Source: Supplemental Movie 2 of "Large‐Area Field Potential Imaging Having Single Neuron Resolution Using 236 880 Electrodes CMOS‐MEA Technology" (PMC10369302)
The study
The authors use a very dense CMOS microelectrode array to record extracellular electrical activity from mouse brain slices, human iPSC-derived cortical neurons, rat sensory neurons and human brain organoids, and test how compounds change it.

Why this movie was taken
It belongs to the recordings without added test drug of human iPSC-derived cortical neurons (XCL-1), grown with human iPSC-derived astrocytes for about six weeks on the chip. It is an electrical map, not a microscope image: each pixel appears to be one electrode on a 235 x 252 grid (59,220 electrodes, sampled at 5 kHz), with axes in electrode numbers. Electrodes are 11.22 µm squares, 0.25 µm apart, but the distance between plotted grid points is not stated. Colour appears to run from dark blue (low) through cyan and yellow to red (high); no colour bar is shown, and whether it codes voltage or firing is not stated. One panel; the printed clock runs from 0.0 to 29.9 s, in steps of about 0.1 s.

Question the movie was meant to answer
Where on the array is spontaneous electrical activity detected, and how does it vary over time and between positions?

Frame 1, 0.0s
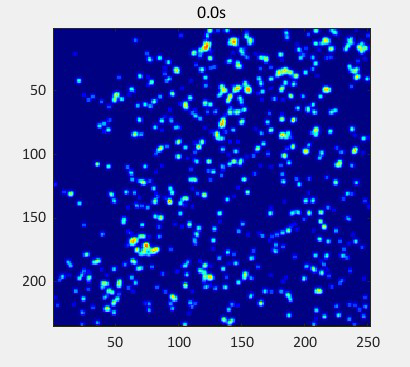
This culture is a layer of human iPSC-derived cortical neurons that has grown for about six weeks with human astrocytes on the electrode array. When a neuron fires, sodium rushes in, mainly near the axon initial segment, and current flowing through the surrounding fluid produces a brief voltage change that nearby electrodes detect. In cultures like this, synapses link the neurons, intrinsically active cells help start firing, and excitation can spread into network bursts. Astrocytes support this by clearing glutamate and potassium, but they do not fire such spikes themselves. With no test drug added, the recording asks where and when the network is active on its own.

At the start, the electrodes already pick up neurons in a widespread but patchy pattern. Hundreds of separate spots, most only a few grid points across, stand out from quiet electrodes, as expected if single neurons or short stretches of axon drive them. A few compact groups give stronger signals, probably from clustered cell bodies or well-coupled, active neurons. One corner region is nearly silent, which could mean few neurons, poor electrode contact or simply cells at rest. No continuous wavefront or array-wide burst is visible. One frame cannot show which of these neurons are firing now and which spots are a standing signal, and the signal scale is not given.

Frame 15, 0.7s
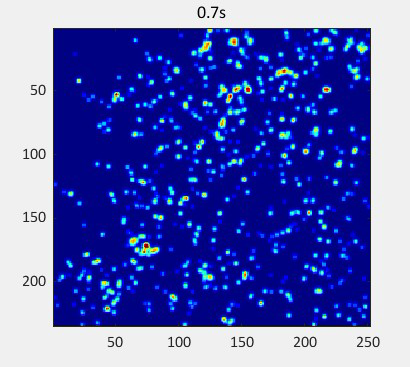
Scattered neurons take turns firing above a steady background, and late in the interval many more join in at nearly the same time. For the first 0.4 s only a few sites strengthen at once: one in the upper central cluster, parts of the lower left cluster, then an isolated site further along that brightens and fades within about 0.2 s. From 0.5 s recruitment is fast: about 40 of some 370 clear sites are raised by then, about 75 by 0.6 s and more than 80 by 0.7 s, some fading while others take over.

The recruited sites are far apart and no front sweeps between them. That suits excitation carried by long axons and synapses, and so many sites rising within 0.2 s look like the start of a network burst rather than chance overlap of independent neurons. Even the briefest signals usually last about 0.15 s, probably because each picture pools that much recording, so synaptic relays that take milliseconds cannot be ordered.

Most spots hold steady throughout; spikes last milliseconds, so this standing pattern is probably a time-averaged or baseline map, and a site's rise above it is the better sign of firing.

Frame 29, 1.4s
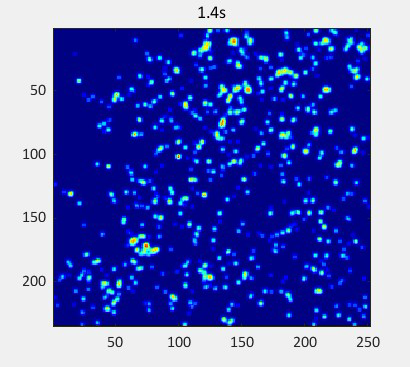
The shared event reaches its peak and then dies down as neurons drop out over several tenths of a second. It is strongest at 0.8 s, when about 100 of some 370 clear sites are raised at once, and more than half rise at some point around the peak, many only weakly. By 1.1 s fewer than half as many are raised, and by 1.4 s about 20. Sites across almost the whole culture take part, including one beside the silent corner, so this is a network burst rather than a local event. Such bursts probably end when synapses run short of releasable transmitter and potassium currents hold neurons back, with help from any inhibitory neurons present; the map cannot separate these.

Some neurons become active only as the others stop. One neuron, or a small group, between the two strong clusters strengthens from about 0.95 s and stays raised until 1.4 s, and a site in the lower part of the upper central cluster is strong at 1.1–1.3 s, then weakens. The first outlasts the roughly 0.15 s over which each picture seems to pool signal, so it probably reflects a spike train.

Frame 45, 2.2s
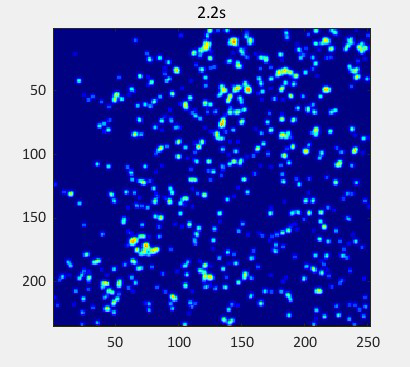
The last of the burst fades and the network enters a lull in which a few neurons strengthen one at a time. About 20 sites are still raised at 1.4 s but only about five from 1.6 s on, so the burst took nearly a second to die away after its peak. The long-lasting site between the two strong clusters stays raised until about 1.6 s and is back to its usual level by 1.8 s, about 0.8 s after it began. If this was a spike train, its end probably reflects slow potassium currents building up with each spike, or the loss of synaptic drive. Between 1.6 and 1.8 s a few separate sites, one of them in the lower left cluster, strengthen briefly, and at 2.0 s part of a group near the top edge does the same.

With so few sites coinciding, these look like independent firing or weak local input. During such lulls, synapses in other cultured networks refill their transmitter stores, which could prepare this one for another event. The steady background map is unchanged, which further supports its being a baseline rather than moment-to-moment firing.

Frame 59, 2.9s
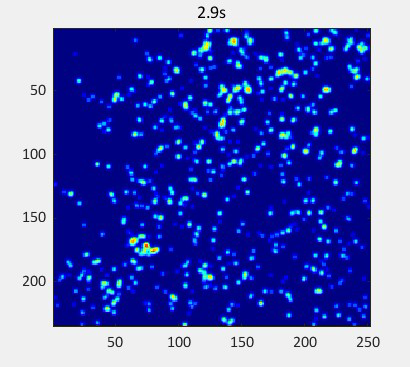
The lull ends locally: neurons in one dense group, the lower left cluster noted earlier, become active in quick succession while most of the network stays at its usual level. Until 2.6 s only small, brief changes appear, including part of a group near the top edge. The cluster's core strengthens at 2.8 s, and at 2.9 s it is stronger still and an adjoining patch has joined it. An isolated, distant site also strengthens at 2.8–2.9 s.

Two neighbouring sites could be the cell body and axon of one neuron, but a spike crosses such a gap in about a millisecond or less, and even one synapse takes only a few. If the 0.1 s lag is real, it more likely reflects neurons exciting one another until more reach threshold, though independent firing remains possible. Part of this cluster also strengthened in the first half second, so it is probably a recurrent hotspot. Whether it can now recruit the wider network is not yet visible.

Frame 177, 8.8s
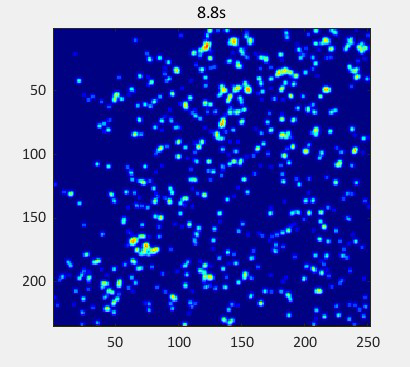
The network produces its second and third shared events, peaking at 3.8 and 6.85 s, so the three so far are almost evenly spaced at about 3 s. Each time, 95–100 of some 370 sites are raised together near the peak, including the lower left core, much of the upper central cluster and isolated sites near opposite edges. Most of the rise takes about half a second, and the network is quiet again by about 4.8 and 7.7 s. Such repetition by the same distant neurons rules out chance overlap and favours synaptic recruitment.

Small signs come first. An isolated site toward the lower edge fires at 2.95–3.05 and 5.95–6.05 s, about 0.6 s before each steep rise, and the lower left core flickers at 2.9, 5.75 and 6.2 s. Returning excitability, occasional intrinsic firing or weak local drive could cause these.

The events end differently. One flank of the lower left cluster fires strongly after the second event, at about 4.15–4.65 s, but hardly after the third, so excitation does not always reach or ignite it. The site in the lower part of the upper cluster follows both, at 4.1 and 7.1 s, as it did the first. At 8.8 s only a few sites, one near the top edge, are raised.

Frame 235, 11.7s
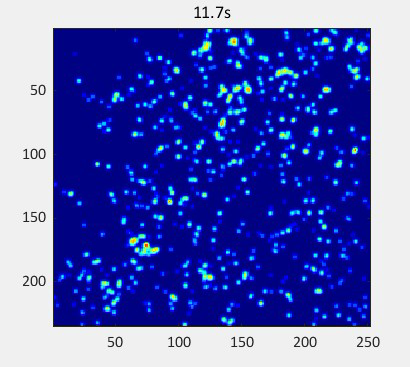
The network produces its fourth shared event, peaking at 9.6 s, 2.75 s after the third, and the lower left cluster again stays active after the rest has quietened. At 9.0 s the core or its neighbour and the isolated early site toward the lower edge have fired, and at 9.3 s about 20 distant sites are raised, including one beside the silent corner. About 100 sites are raised together at 9.6 s, 25 at 10.2 s and only a few after 10.5 s. The nearly constant interval suggests that recovery of synapses and membrane currents, or intrinsically rhythmic neurons, sets the timing.

Within the cluster, activity shifts: the core dominates at 9.8 s, patches on both sides are strong near 10.2–10.3 s, and only one flank is still raised until about 10.75 s. By 11.2 s it is quiet. Changing partners suggest several neurons exciting one another, perhaps sustained by slow NMDA-receptor currents and late transmitter release, both of which can revive firing within a burst in models of iPSC-derived networks (PMC11589196).

At 11.7 s the core is raised again with a few isolated sites elsewhere. A similar flicker preceded the event in this interval by about half a second, so it may show returning excitability rather than a failed start.

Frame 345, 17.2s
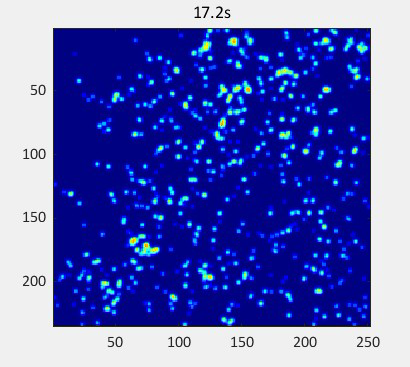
The network produces its fifth and sixth shared events, peaking at 12.3 and 15.15 s and 2.7–2.85 s after the one before, then falls into a lull. Each raises 80–90 sites at once, including much of the upper central cluster, the lower left core and a site beside the silent corner. Between them, the core flickers at 14.05–14.5 s and the isolated early site toward the lower edge fires at 14.35 s, about half a second before the steep rise; the core is quiet again at 14.7 s, so these are separate brief firings rather than a steady build-up.

The two clusters again end differently. Most of the upper one settles within about 0.3 s of each peak, but the site in its lower part fires late, at 12.75 and 15.6 s. In the lower left cluster, one flank follows the core in both events. After the sixth it strengthens repeatedly from 15.25 to 16.7 s, in steps a few tenths of a second apart, long after the core has weakened. Repeated firing suggests reverberating local excitation, or one neuron firing in short bursts.

The neuron or small group between the clusters fires from 13.7 to 14.55 s with no event under way, so its trains are not simply a fixed echo of bursts.

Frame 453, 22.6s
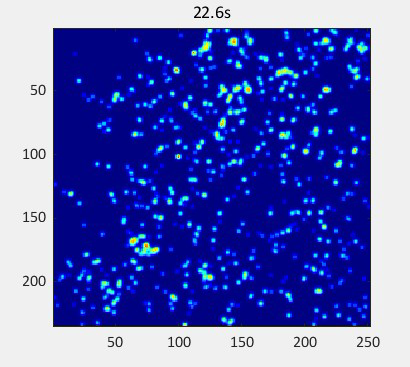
The network produces its seventh and eighth shared events, peaking at 18.1 and 20.85 s, again 2.75–2.95 s after the one before, then returns to scattered firing. About 90–100 sites are raised near each peak, among them several in the upper central cluster and the lower left core, and most have settled within about half a second. Before them the core flickers at 17.5–17.65 and 20.0–20.1 s, and the isolated early site toward the lower edge fires about 0.6 s ahead of each steep rise. Such regular recurrence favours a recovery process or intrinsically rhythmic cells over chance threshold crossing.

The lower left flank rises only weakly in the seventh event but strongly at 21.0–21.25 s in the eighth, as the core weakens; both are quiet by 21.5 s. Spread from core to flank is therefore common but not obligatory, perhaps depending on how far the flank's own synapses and currents have recovered.

The site in the lower part of the upper cluster fires late again, at 18.65 and 21.4 s, so delayed firing is not unique to the lower left. By 22.6 s three isolated sites are raised; two were already raised at 22.2 s, suggesting spike trains in individual neurons without wider recruitment.

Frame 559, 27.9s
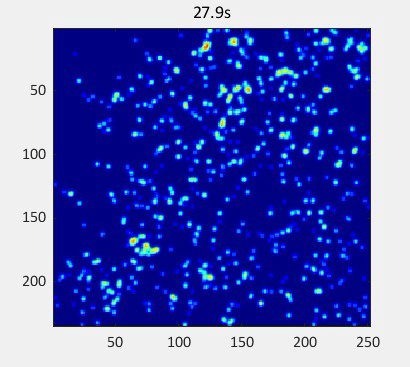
The network produces its ninth and tenth shared events, peaking at 23.65 and 26.5 s, each about 2.8 s after the one before. About 85–95 sites rise together, including much of the upper central cluster. Few sites are raised from 25.0 to 25.7 s; at 26.1 s the lower left core is strong with about ten distant sites, and dozens more join by 26.4 s. The core's slightly early rise could make it one initiator here, though other sites rise with it.

The lower left flank fires in two separated bouts after both events: at about 24.2 and 24.65–24.85 s, and at 26.75–27.05 and 27.3–27.6 s. Each second bout comes when the core is weak or quiet, so local excitation probably reverberates or the flank neuron fires on in bursts of its own. The site in the lower part of the upper cluster follows both events, at 24.25 and 27.0 s.

Two isolated trains end near 23.1 s, just before the ninth event; one, between the clusters, starts again at 26.8 s and lasts about 1 s. Their long firing seems partly independent of the network's rhythm.

By 27.9 s only a few sites, one of them near the top edge, stand out.

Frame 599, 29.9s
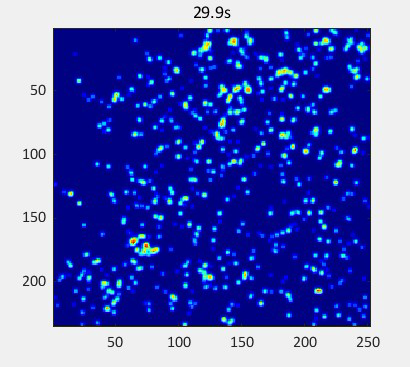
The network produces its eleventh shared event, peaking at 29.55 s, 3.05 s after the tenth, and builds it more slowly than the others. Only scattered sites rise up to 28.6 s, among them the isolated early site near 28.05 s, the lower left core in brief flickers at 28.25–28.5 s and a few others. Part of the upper central cluster strengthens at 28.9 s along with several distant sites, more of that cluster joins by about 29.25 s, and the core follows at 29.3 s. Climbing from near rest to the peak takes about 0.9 s, against 0.45–0.7 s before, and at most about 75 sites are raised at once instead of 80–100. Incomplete recovery, or a looser start among several groups, could explain the weaker synchrony.

Across the eleven events the two clusters rise within about 0.15 s of each other, without one always leading, so neither looks like a required initiator. Neurons nonetheless tend to join in a similar order each time and no front crosses the culture, which suggests that fixed wiring and individual excitability set the order.

Most sites settle by 29.9 s, while the lower left core stays raised and a distant isolated neuron or small group fires strongly. The resting map has barely changed over 30 s, consistent with stable neurons and contacts.

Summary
Human iPSC-derived neurons, supported by astrocytes, form a synaptically linked network that fires together in a nearly regular rhythm. Eleven network-wide events peak at 0.8, 3.8, 6.85, 9.6, 12.3, 15.15, 18.1, 20.85, 23.65, 26.5 and 29.55 s, on average 2.9 s apart (range 2.7–3.05 s). Near each peak 75–100 of about 370 clear sites are raised at once, and more than half rise at some point, many weakly. Between events only a few neurons or small groups fire. Events build over 0.45–0.9 s and fade within about a second; the lower left cluster often stays active longest.

Recurrent excitation probably ignites each event. In models of such networks, slow potassium currents end the burst while synaptic depression weakens firing within it (PMC11589196), and recovery would set the wait. Intrinsically rhythmic neurons with adaptation could also produce it (PMC5808224).

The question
The movie answers this partly. It clearly shows where signals differ: hundreds of small spots, strong upper central and lower left clusters, and one nearly silent corner. These positions barely change over 30 s, so much of the map is probably baseline or time-averaged signal rather than momentary firing.

It also shows variation: shared events about every 2.9 s, quiet spells between them, isolated trains lasting up to about 1.5 s (21.65–23.1 s), and sites with their own timing. Without a signal scale, it cannot give firing rates or separate silence from poor contact. Each picture seems to pool about 0.15 s, too coarse to resolve synaptic spread.

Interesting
1. The rhythm is unusually regular: intervals vary by about 4%, against 23% in a human neuron-astrocyte co-culture at 33 days (PMC11198861). I am confident of the rhythm over these 30 s, not its cause. Blocking AMPA and NMDA receptors should abolish a synaptic rhythm but spare pacemaker firing; blocking slow potassium currents should change the interval.

2. Some neurons fire before the network and others after it. One isolated site toward the lower edge fires before all eleven steep rises, usually by 0.4–0.7 s, and the lower left core often flickers too. A site in the lower part of the upper cluster fires 0.5–0.85 s after the rise in all ten events followed that long. The first could be a very excitable neuron or a trigger; the second could be released from inhibition or driven by late transmitter release. I am confident of the timing, not the roles. Silencing each neuron, and blocking GABA-A receptors, would test them.

3. One flank of the lower left cluster fires strongly after seven events but weakly or hardly in the other four (the last is cut off early), sometimes in repeated bouts. Reverberating local excitation or a bursting neuron could do this. I am fairly sure of the pattern, unsure of the mechanism. NMDA-receptor blockers, spike sorting and staining for cell types and synapses would help.

